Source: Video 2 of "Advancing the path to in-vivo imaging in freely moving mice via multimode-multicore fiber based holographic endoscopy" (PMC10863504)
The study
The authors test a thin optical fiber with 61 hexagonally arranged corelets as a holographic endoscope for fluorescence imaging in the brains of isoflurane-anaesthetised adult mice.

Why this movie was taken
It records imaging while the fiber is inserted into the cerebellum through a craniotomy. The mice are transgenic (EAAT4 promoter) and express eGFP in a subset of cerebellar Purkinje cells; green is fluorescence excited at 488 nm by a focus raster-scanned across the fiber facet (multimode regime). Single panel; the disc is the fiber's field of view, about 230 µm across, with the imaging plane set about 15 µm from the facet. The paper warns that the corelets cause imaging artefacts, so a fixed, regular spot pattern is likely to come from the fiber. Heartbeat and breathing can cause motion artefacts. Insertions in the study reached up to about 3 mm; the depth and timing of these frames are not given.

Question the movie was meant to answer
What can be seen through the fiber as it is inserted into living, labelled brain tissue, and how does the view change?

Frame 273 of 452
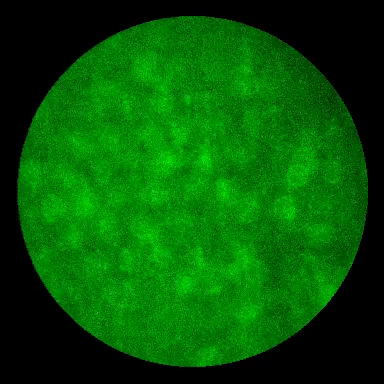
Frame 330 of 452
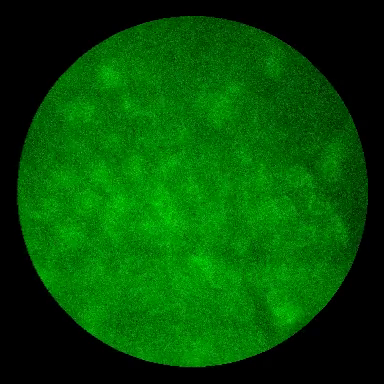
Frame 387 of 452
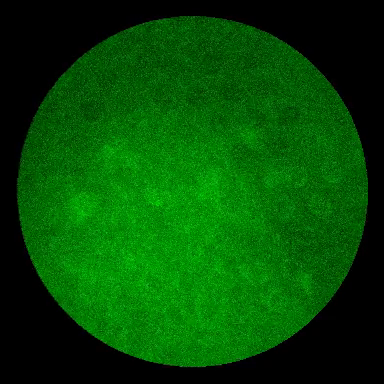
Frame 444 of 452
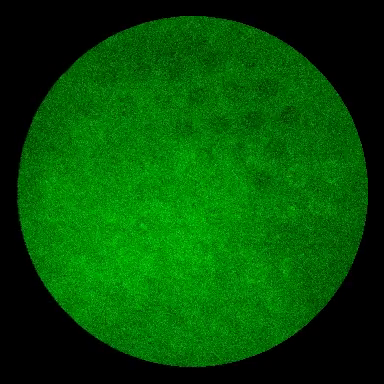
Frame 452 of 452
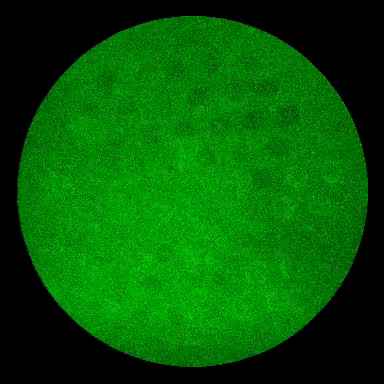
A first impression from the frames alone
A constellation of four labelled bodies keeps its identity across several corelets: the best soma candidates in the movie. Seen: four compact patches, roughly 13-16 µm across, keep the same neighbour arrangement at 330, 336, 348, 361, 374, 387 and 400, then dissolve near 413. The lower pair can probably be followed back to about 297. From 330 to 361 they travel about 40-55 µm, roughly two corelet spacings, without blinking on and off as the corelet-bound patches did. They also outlast almost all the finer texture. Established: labelling is restricted to a subset of Purkinje cells, whose somata are large (about 20 µm) and lie in one layer. Inference: sparse, persistent, similar-sized bodies fit labelled somata slightly out of focus better than corelet imprints or cut dendrites. Dendrite clusters remain possible because no process is seen attached.

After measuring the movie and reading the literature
Four glowing bodies drift together past the fiber
Late in one fiber insertion into a living mouse cerebellum, four of four tracked glowing bodies keep the same neighbours while sliding about 40-53 micrometres across the fiber's fixed spot pattern, so they are real objects in the tissue; that they are Purkinje cell bodies is likely but untested.

As the fiber goes deeper into the cerebellum, the crowded bright texture fades and a few isolated glowing bodies remain. Are they tissue or ghosts of the 61 corelets, and are they cell bodies? The second question cannot be settled here: no z-stack, stain or section exists for this track.

The first can. Four of four bodies move 40-53 um between frames 338 and 361. Of 28 control peaks tracked the same way from 344 to 361, none reached the bodies' 39 um or more; their median was 9 um. Each body's velocity correlates 0.87-0.90 with the other three, against at most 0.59 for a control. Without a tracker, the four-point pattern slid over 3,902 positions fits best within 7 px of the tracked place in 11 of 11 frames. The bodies also stay visible in pixels outside the corelets.

Some results cut the other way. In three of six windows, one or two controls were as bright outside the corelets as at least one body, so motion and arrangement carry the case, not brightness. Tracking backwards lost two bodies with a 7 px search and recovered all four only at 11 px. Contrast drops between corelets in three of four bodies, and late outlines fill gaps between dark corelets. The 'would refute' condition is thus partly met for brightness and outline, not for existence or motion. Size, offered as support, matches bright corelet spots and proves nothing.

Two details of the first reading change. The group fades but does not dissolve near 413: all four exceed the random 99th percentile at 445-452, the upper right one only marginally. And it is not rigid: the upper pair closes from 106 to 86 um and reopens. Only the lower right body can be followed back to about 300.

Labelled Purkinje somata slightly out of focus remain the best reading, at about 65% (inference). Two of four bodies lengthen along faint streaks, so neurites remain possible. The other insertion movie also ends with isolated persistent bodies, but they separate: the kind of object repeats in 1 of 1, the fixed arrangement in 0 of 1.

The paper already has the main point. Fig. 4c,d names similar patches as Purkinje somata in low-density regions, and the Discussion reports the corelet artefact and tissue displacement. New here are only the test separating four bodies from the fiber pattern and their persistence. Tissue carried ahead of the fiber could explain that persistence, but the cause is untested. Stained sections or a z-stack with the fiber parked would settle identity.

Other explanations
(1) Corelet imprint, under 3%. For: contrast depends on corelets in 3 of 4 bodies; in some windows 1-2 control peaks are as bright. Against: 0 of 28 controls travel as far; tracker-free template follows the motion in 11 of 11 frames.
(2) Different patches taking over the positions, about 5%. For: reverse tracking loses UL and LL at a 7 px radius. Against: same forward tracks at all six radii, full return at 11 px, template test. Open before about 332.
(3) Dendritic shafts, axon swellings or other labelled neurites, about 17%. For: UL and LR elongate along moving streaks. Against: mostly compact, outlast finer texture.
(4) Labelled fragments or damaged cells pushed ahead of the 278 um fiber, about 10%. For: in view for over 100 frames, spacing flexes, contrast falls. Against: neighbours kept. Not separable here.
(5) Debris fixed on the facet, under 1%: they move relative to the corelets.

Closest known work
Nearest: PMC10863504 (source, opened), same fiber, mice and kind of object, identified as somata in Fig. 4c,d. Left as new: only the tracking and corelet control for four bodies, their persistence to the end of the movie and their flexing spacing. PMC6249210 (passages opened): somata (10-20 um) and processes of inhibitory neurons through a multimode fiber, with a movie during penetration; different region, thinner fiber without corelets. PMC10076269 (passages opened): side-view multimode probe recorded through brain depth, and blood flow slowed by straight-view insertion; Thy1-GFP, different geometry. PMC10798506 and PMC6298975: search openings only, not opened.

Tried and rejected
Temporal-median flat-field: slow bodies subtract themselves and leave bright/dark pairs; pulp-only pixels used instead. Gaussian size fits after 355: unstable, up to 31 um. Whole-field shift estimates at 300-342: always zero because the static fiber pattern dominates. UL and UR tracks before about 325-332: disc-edge artefacts. A process attached to UL: faint tail and streaks, confounded by corelets. First control set left out tracks captured by a body; repeated with all 28 kept. Pulp brightness as a stand-alone proof: dropped, because 1-2 controls match it in some windows.

